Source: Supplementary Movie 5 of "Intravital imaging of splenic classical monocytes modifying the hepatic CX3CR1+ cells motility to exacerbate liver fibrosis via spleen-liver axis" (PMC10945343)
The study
The authors induce liver fibrosis in mice with repeated CCl4 injections, remove the spleen or transfer spleen cells, and film CX3CR1+ cells in the living animal to test what spleen-derived cells do in the liver.

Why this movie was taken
It is part of the transfer experiment. Recipients are CCl4-treated, splenectomised CX3CR1-GFP/+ mice; the exposed liver of anaesthetised mice is filmed 24 h after transfer (spinning disk confocal, 20x). Four panels: PBS (apparently the no-cell control), AT-Splenocytes, AT-CX3CR1 cells, AT-Classical Mon (classical monocytes); AT = adoptive transfer, donors fibrotic. Green: CX3CR1-GFP cells. Blue: transferred cells (tdTomato splenocytes, or sorted cells dyed with CellTracker Red; the sorted cells come from CX3CR1-GFP/+ donors). Red: hepatic vessels (CD31-AF647). White arrows: transferred cells. Scale bars 50 µm. Panel clocks (apparently min:s) run from 00:00 to 13:14, 13:09, 24:31 and 24:48, so the panels play at different rates.

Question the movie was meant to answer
How do the recipient liver's CX3CR1-GFP cells and the transferred cells behave over time, and does this differ between the transfer groups?

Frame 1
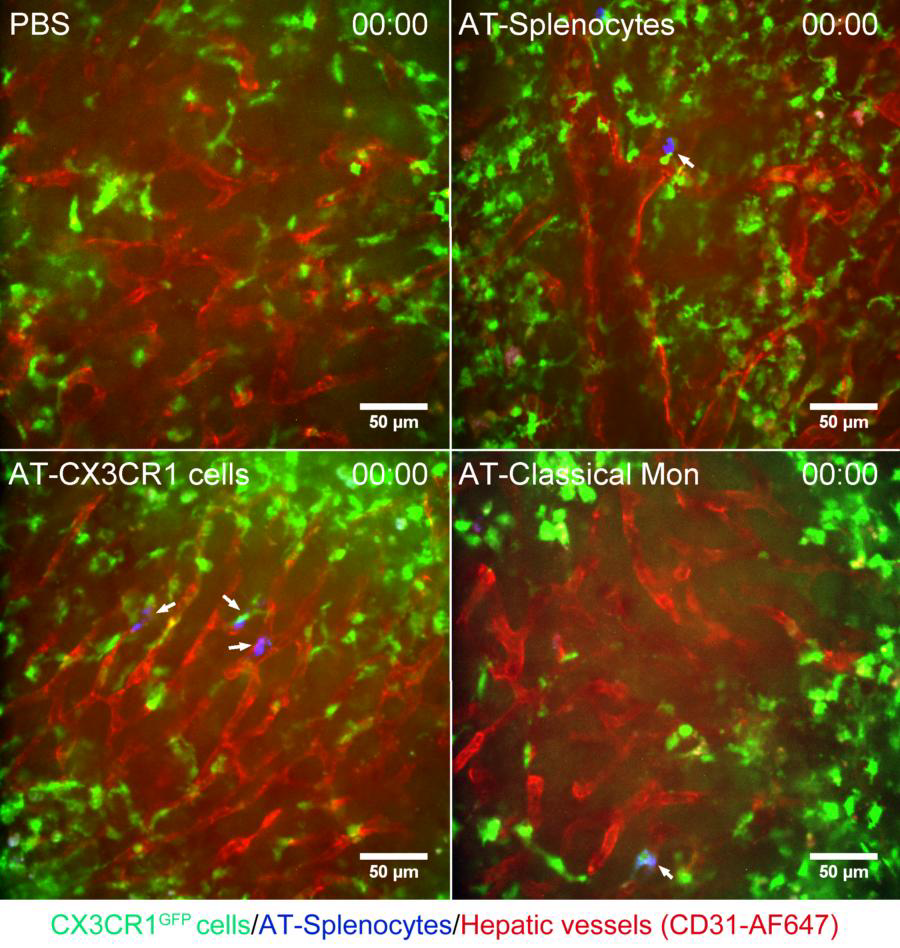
This is the fibrotic liver of a living mouse, where unlabelled hepatocyte plates lie between sinusoids outlined by CD31 on their endothelium. CX3CR1-GFP marks mainly monocytes and the macrophages and dendritic cells related to them; Kupffer cells are known to express little CX3CR1. In other work, liver injury draws blood monocytes into the liver, where they and their macrophages can promote scarring or help resolve it after CCl4 [PMC3368797]. The spleen is a monocyte reservoir [PMC4237472], so splenectomy removes one source, and the transfers test what returning its cells does.

At 24 h, the recipient livers already hold many CX3CR1-GFP cells. They are dense and branched beside a large vessel after splenocyte transfer, covering about 12% of that field against 7-9% in the other three. They are often elongated in the PBS field, and gathered in compact clusters around a cell-poor area after classical monocyte transfer. Branched cells are probably tissue macrophages or dendritic cells, while compact ones could be monocytes. Single fields cannot separate a treatment effect from local variation.

Few arrowed donor cells are present: one marked splenocyte near a vessel branch, three CX3CR1 cells among the parallel sinusoids and one classical monocyte. The splenocyte lies directly against a bright recipient GFP cell at the branch. GFP overlaps the dye in the monocyte and in part of at least one CX3CR1 cell, as expected from GFP-carrying donors. Whether any cells crawl, probe or stay put needs later frames.

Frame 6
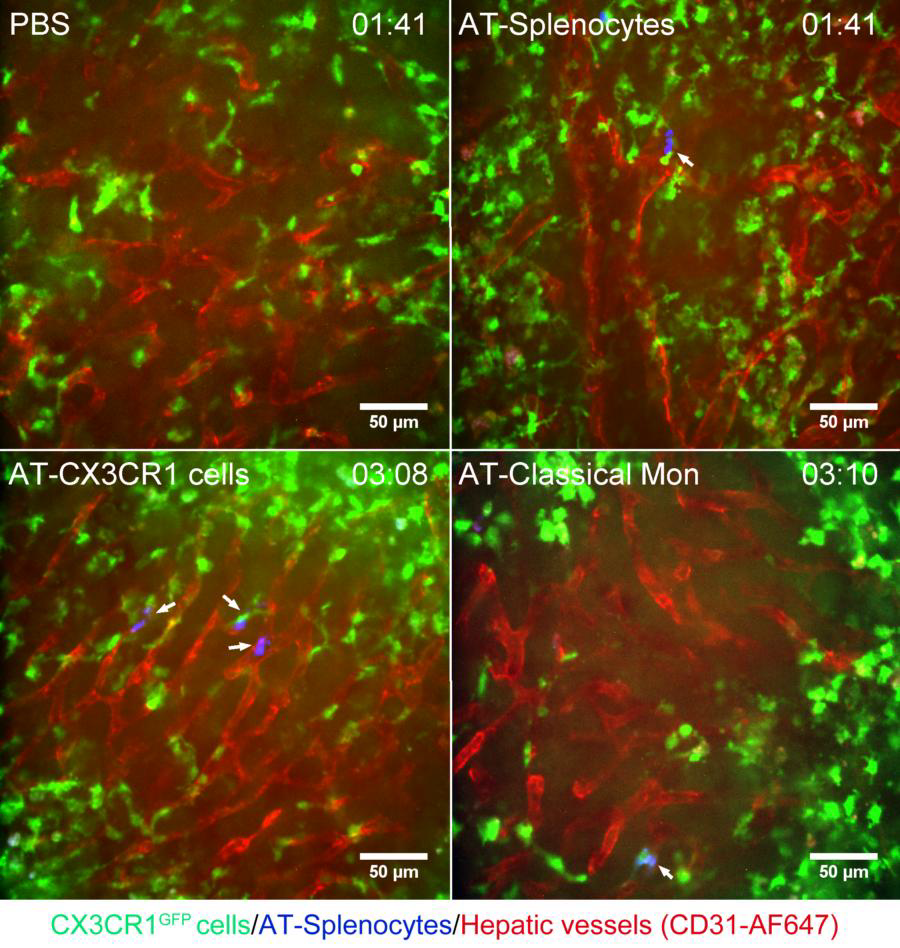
The transferred splenocyte is stretching away from a recipient CX3CR1-GFP cell that its rear still touches, as far as this optical resolution shows. Its body lengthens from about 13 to 21 µm by 01:41 and becomes narrow and segmented. The front advances about 6 µm away from the vessel branch while the rear stays against the GFP cell, so net displacement is only 3-4 µm. Such remodelling probably reflects actin-driven crawling with an anchored rear. Tilting within the optical section could give a similar outline, and the CD31 signal does not show whether the cell is inside the vessel.

The three donor CX3CR1 cells and the donor classical monocyte stay at their sites for about three minutes. Free-flowing blood cells would cross such a field in seconds, so they are held by adhesion, within tissue or by narrow sinusoids.

Recipient cells differ between fields. Those in the PBS and classical monocyte fields are almost all settled. In the CX3CR1-cell recipient, two compact GFP cells creep along a CD31-walled sinusoid from 01:15, at roughly 8-11 µm/min. That matches the crawling of CX3CR1-GFP monocytes in mouse liver sinusoids elsewhere, at 2-21 µm/min [PMC4072804]. Dim GFP cells also lie inside the splenocyte recipient's large vessel. One field per group cannot tie this to the transfer.

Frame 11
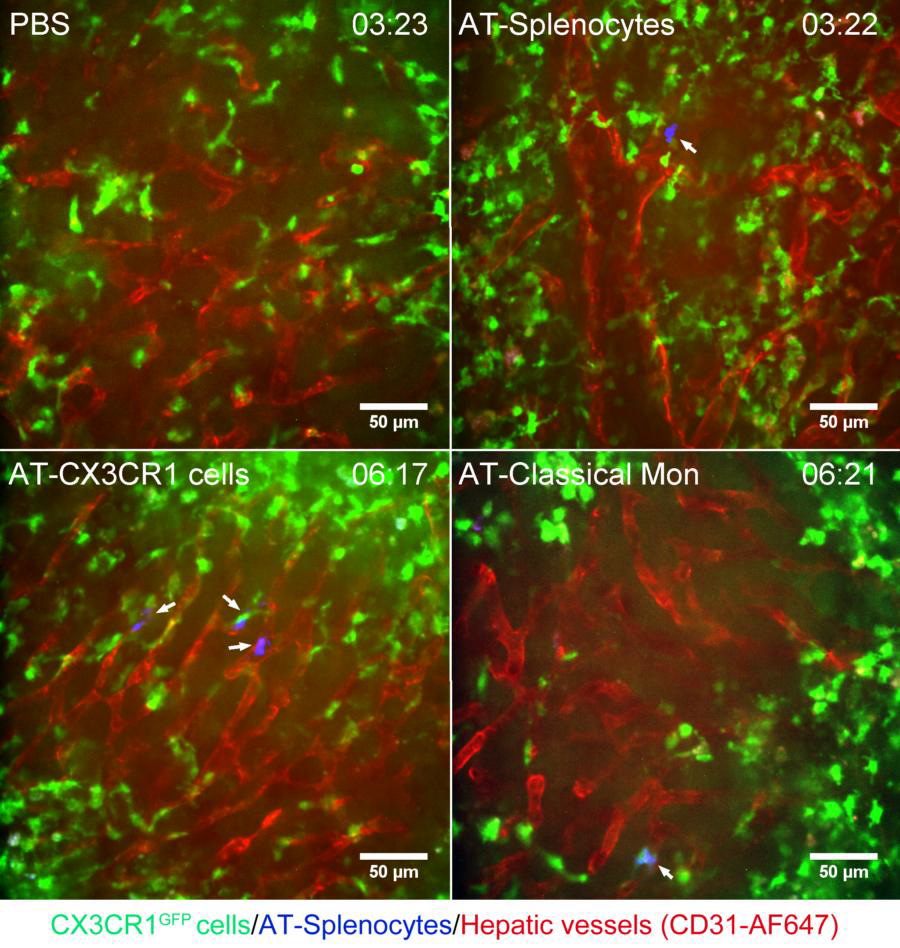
The transferred splenocyte detaches from the recipient CX3CR1-GFP cell at the vessel branch and pulls its rear forward, as a crawling cell does. It reaches about 24 µm at 02:01 with its rear still against that cell, then shortens to about 15 µm by 03:02. The rear retracts some 9 µm while the front gains 5 µm, so the centre moves about 7 µm away from the branch and a gap of nearly 9 µm opens. This extend-then-shorten sequence supports active, probably actomyosin-driven, motility over tilting. The apparent contact had lasted at least two minutes from the start of filming. The GFP cell is briefly drawn to a point toward the departing splenocyte, which would fit adhesion between them, although a projected image cannot prove a membrane contact.

The donor CX3CR1 cells and classical monocyte are still in place after more than six minutes, which favours stable retention over a passing pause.

Inside the large vessel, a dim recipient GFP cell creeps about 10 µm in 100 s. In the CX3CR1-cell recipient, the second compact cell reaches the narrow end of its sinusoid by 04:24. Both are slow enough for adhesive crawling by monocytes. PBS recipient cells remain settled.

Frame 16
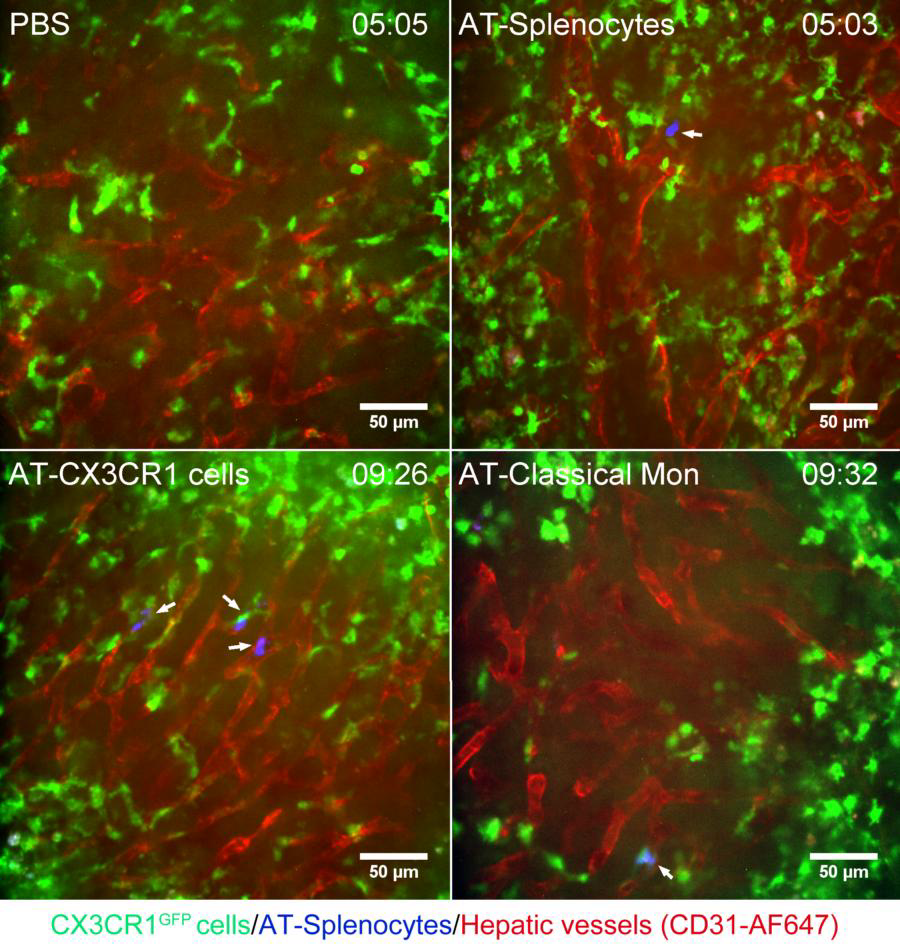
The transferred splenocyte has slowed and become more compact after its earlier extension and shortening. Its segmented body becomes a smoother oval by about 04:00 and changes little to 05:03, while its centre still creeps about 3 µm, in the same direction as before, at roughly 2 µm/min. That is about half its previous speed, a slowdown rather than an arrest, though one optical section could miss motion in depth. A faint GFP signal lies just below it, perhaps a neighbouring cell's process; contact cannot be established.

Inside the large vessel, dim recipient GFP cells are crawling, probably as monocytes on the endothelium. One can be followed frame to frame: it covers about 13 µm at 8 µm/min toward the side branch. In other liver imaging, crawling CX3CR1-GFP cells were Ly6C-low monocytes, while Ly6C-high ones passed through rapidly [PMC4072804]; subset is unmarked here. In the CX3CR1-cell recipient, a compact cell travels back along the same sinusoid, about 23 µm between 06:17 and 08:48. Movement both ways in one vessel favours crawling over drift in the blood.

The donor CX3CR1 cells and classical monocyte remain at their sites past nine minutes, and PBS recipient cells stay settled.

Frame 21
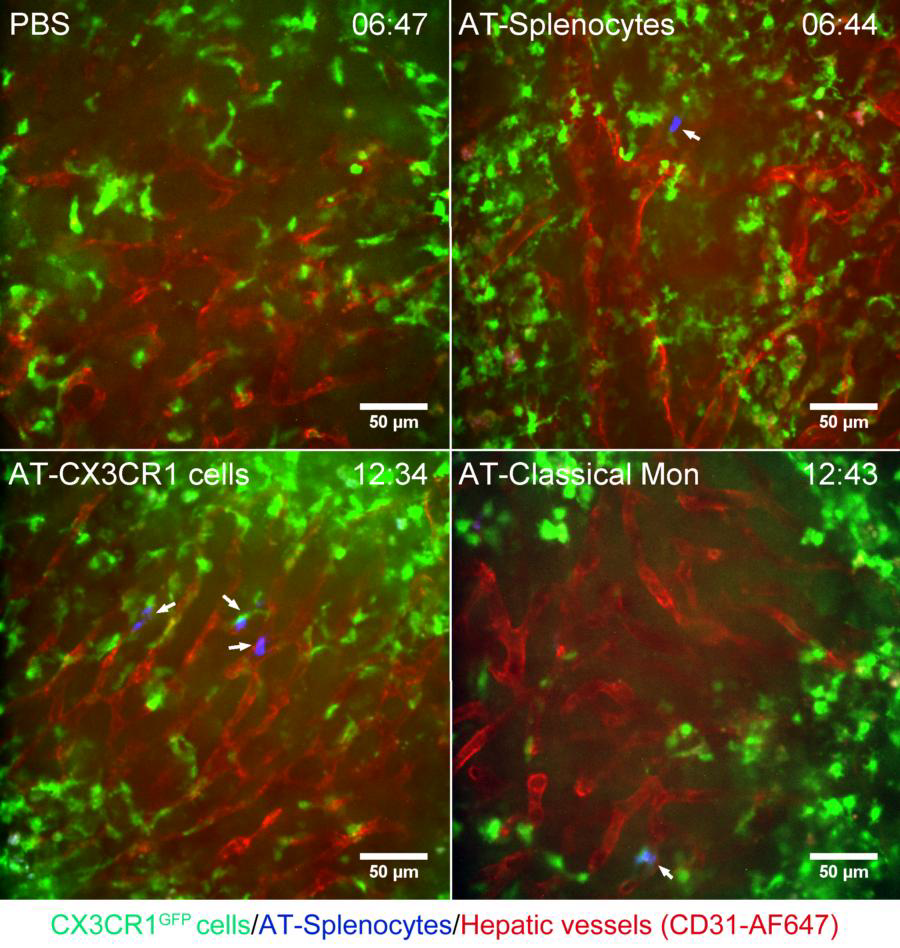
The transferred splenocyte keeps creeping away from the vessel branch as a compact, slanted cell. Its centre moves roughly 5 µm in its earlier direction, at 2-3 µm/min, only slightly faster than before. Its length stays at 13-16 µm, so there is no second bout of marked elongation like the one before 02:01. The motion is slow and directional, probably actin-driven, and the nearby GFP cells show no matching movement that would suggest pursuit.

At the fork of the large vessel, a recipient GFP cell that has sat there since the start bends into a curve along the CD31-marked wall from about 06:04, and its centre shifts about 5 µm. Its mean brightness does not change, so it is reshaping in place rather than entering the optical section. It could be a monocyte spreading on endothelium or a macrophage beside it.

The dim GFP cell crawling in the vessel covers another 9 µm and slows as it reaches the mouth of the side branch. A second dim cell appears near the opposite wall at about 06:04 and also creeps along.

The donor CX3CR1 cells and classical monocyte remain at their sites past 12 minutes; the one with two dye-bearing parts keeps both, as at the start. PBS recipient cells still hold position.

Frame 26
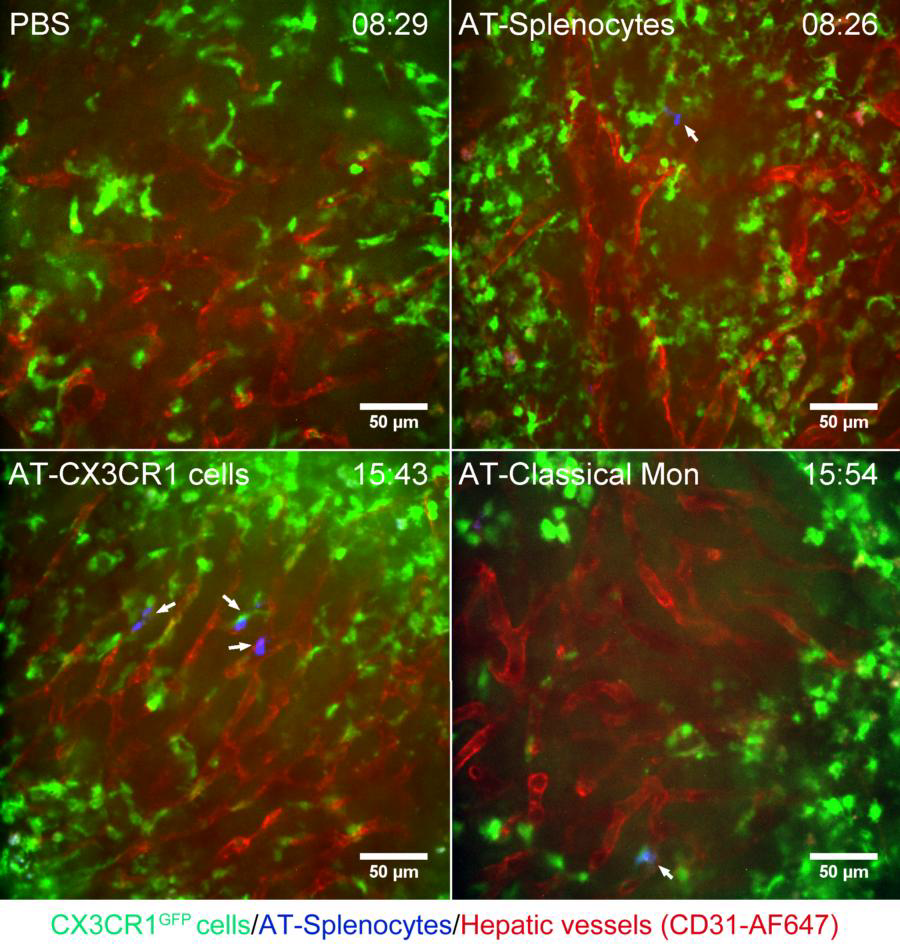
The transferred splenocyte sends out a thin process sideways, toward the branched recipient GFP cell above the vessel fork. A faint strand is visible from about 07:25 and a clear process by 08:05, while the body shrinks in outline and its centre shifts only about 4 µm. This is probably an actin-driven protrusion taking cell content with it. Part of the body may also have left the optical section, which would make it look smaller. The process ends close to a thin GFP-positive strand, but contact is not clear.

At the vessel fork, the curved recipient GFP cell holds its place and shape along the CD31-marked wall for more than two minutes after bending. This persistence favours a cell adhering to the vessel wall over one drifting past, though it could lie on either side of it. The first dim crawling cell has nearly stopped at the mouth of the side branch; the second continues about 11 µm across the vessel.

In the CX3CR1-cell recipient, a compact GFP cell again moves along the crawled sinusoid, about 17 µm between 12:34 and 15:05. The donor CX3CR1 cells and classical monocyte stay in place beyond 15 minutes. PBS recipient cells remain settled.

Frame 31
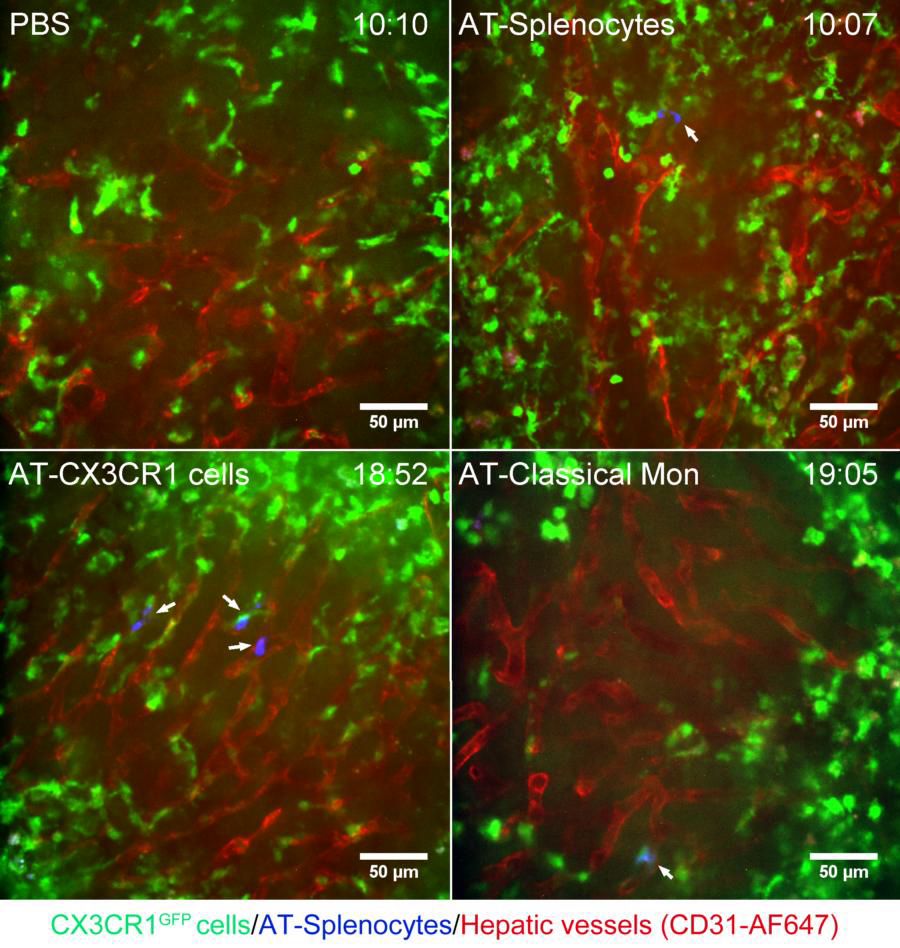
Bright, round recipient CX3CR1-GFP cells now join the dim crawling cells in the large vessel beside the transferred splenocyte. One appears just below the fork at 08:46 and two are there at 09:06. One then holds its place for about a minute, which suggests arrest on the endothelium, since flowing blood would sweep it away in seconds. The other is gone by 09:26. At 09:47 an equally bright, elongated cell lies farther along, possibly the same one after a quick move, and by 10:07 a cell about 18 µm beyond it has rounded up. A speed near 54 µm/min exceeds reported monocyte crawling in small vessels, about 12 µm/min [PMC5742122], so rolling or brief detachment is more likely. They are probably monocytes; leaving the vessel is not seen.

The splenocyte stretches to about 20 µm, ending as two lobes joined by a faint bridge. From 08:46 the leading lobe lies against the branched GFP cell with no resolvable gap. This fits a probing or squeezing cell, though a second cell is possible and membrane contact remains unproven.

Donor CX3CR1 cells and the classical monocyte stay put past 18 minutes, and PBS recipient cells remain settled. In the CX3CR1-cell recipient, the sinusoidal GFP cell turns back, about 13 µm by 16:58.

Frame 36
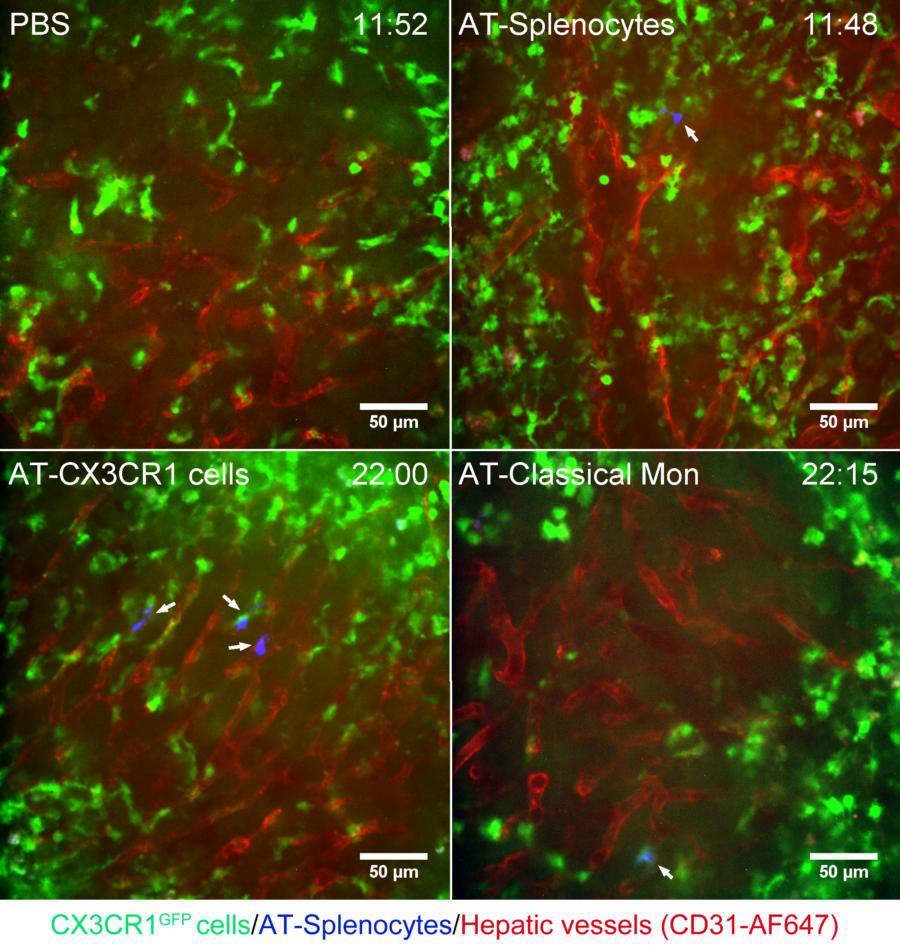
Two round recipient CX3CR1-GFP cells in the large vessel are probably crawling on its endothelium. The cell below the fork shifts gradually by about 6 µm, and the one farther along moves about 7 µm, mostly across the vessel. Both travel at roughly 4 µm/min while the CD31-marked walls stay put. Steady, slow movement across the vessel's axis fits adhesive crawling by monocytes better than transport by blood, though drift in sluggish flow is possible. Neither cell is seen leaving the vessel. The curved GFP cell at the fork also starts to move, sliding about 5 µm around the bend from 10:47, so it is a slow-moving cell rather than a fixed one.

The transferred splenocyte gathers its mass back into the lobe farther from the branched GFP cell. The small lobe beside that cell shrinks but remains until 11:48, so the two cells have appeared to touch for about three minutes. The stretch therefore looks more like a probe being withdrawn than a cell squeezing through, and the persistent link favours one cell over two.

All three donor CX3CR1 cells and the classical monocyte hold their sites past 22 minutes with only slight reshaping. In the CX3CR1-cell recipient, another compact GFP cell creeps about 17 µm along the same sinusoid. PBS recipient cells remain settled.

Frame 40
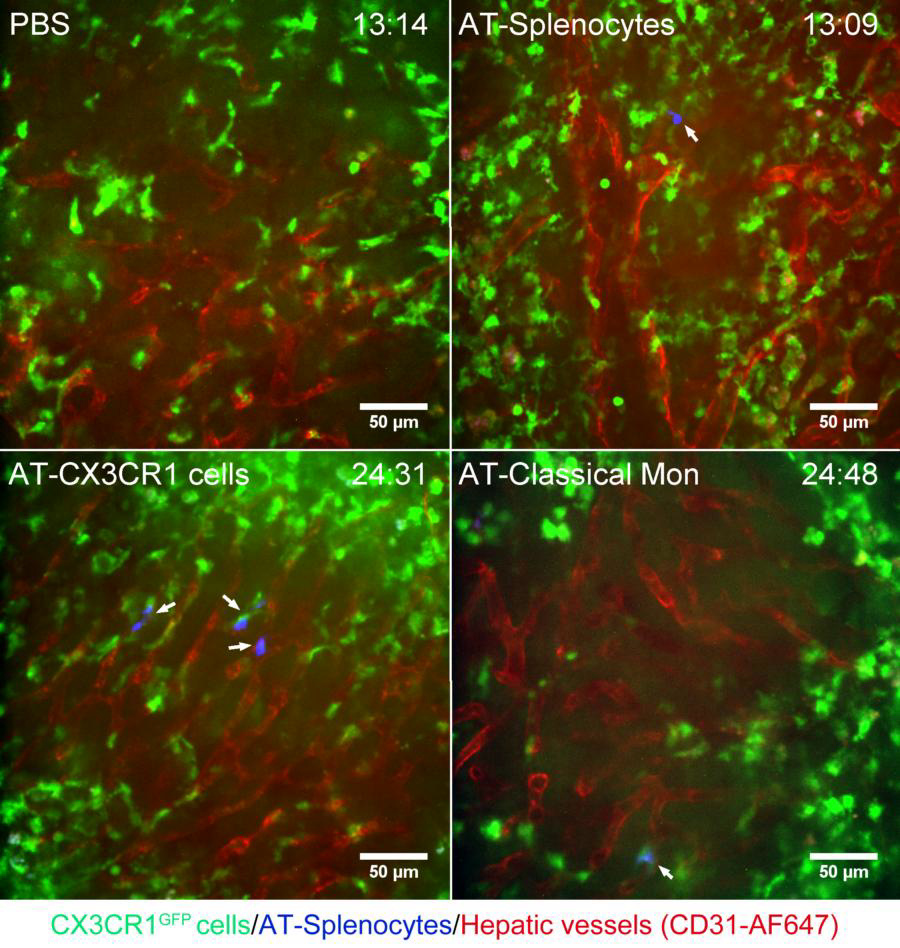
The recipient CX3CR1-GFP cell farther along the large vessel speeds up, while the one below the fork nearly stops. The first covers about 18 µm in 80 s, now mostly along the vessel, with its longest step (about 9 µm) between 12:08 and 12:28. The other shifts only about 3 µm. Such unequal speeds in one vessel fit individually adhering, crawling cells better than shared drift in sluggish blood. The faster cell's average, about 14 µm/min, lies within the 2-21 µm/min reported for patrolling monocytes [PMC4072804], but GFP alone does not identify the subset. The GFP cell at the fork loses about half its visible area, probably moving out of the optical section, and the one that first touched the splenocyte elongates and shifts about 4 µm.

The splenocyte loses its outer lobe by 12:08 and rounds up with a short remaining process, while its body barely moves. The roughly three-minute apposition to the branched GFP cell thus ends in withdrawal.

All three donor CX3CR1 cells and the classical monocyte remain at their sites past 24 minutes, and PBS recipient cells stay settled. The movie therefore shows retention of the few sorted donor cells. Recipient GFP cells crawl in the splenocyte recipient's large vessel and in a sinusoid of the CX3CR1-cell recipient, but not visibly in the PBS field. One field each cannot make that a transfer effect.

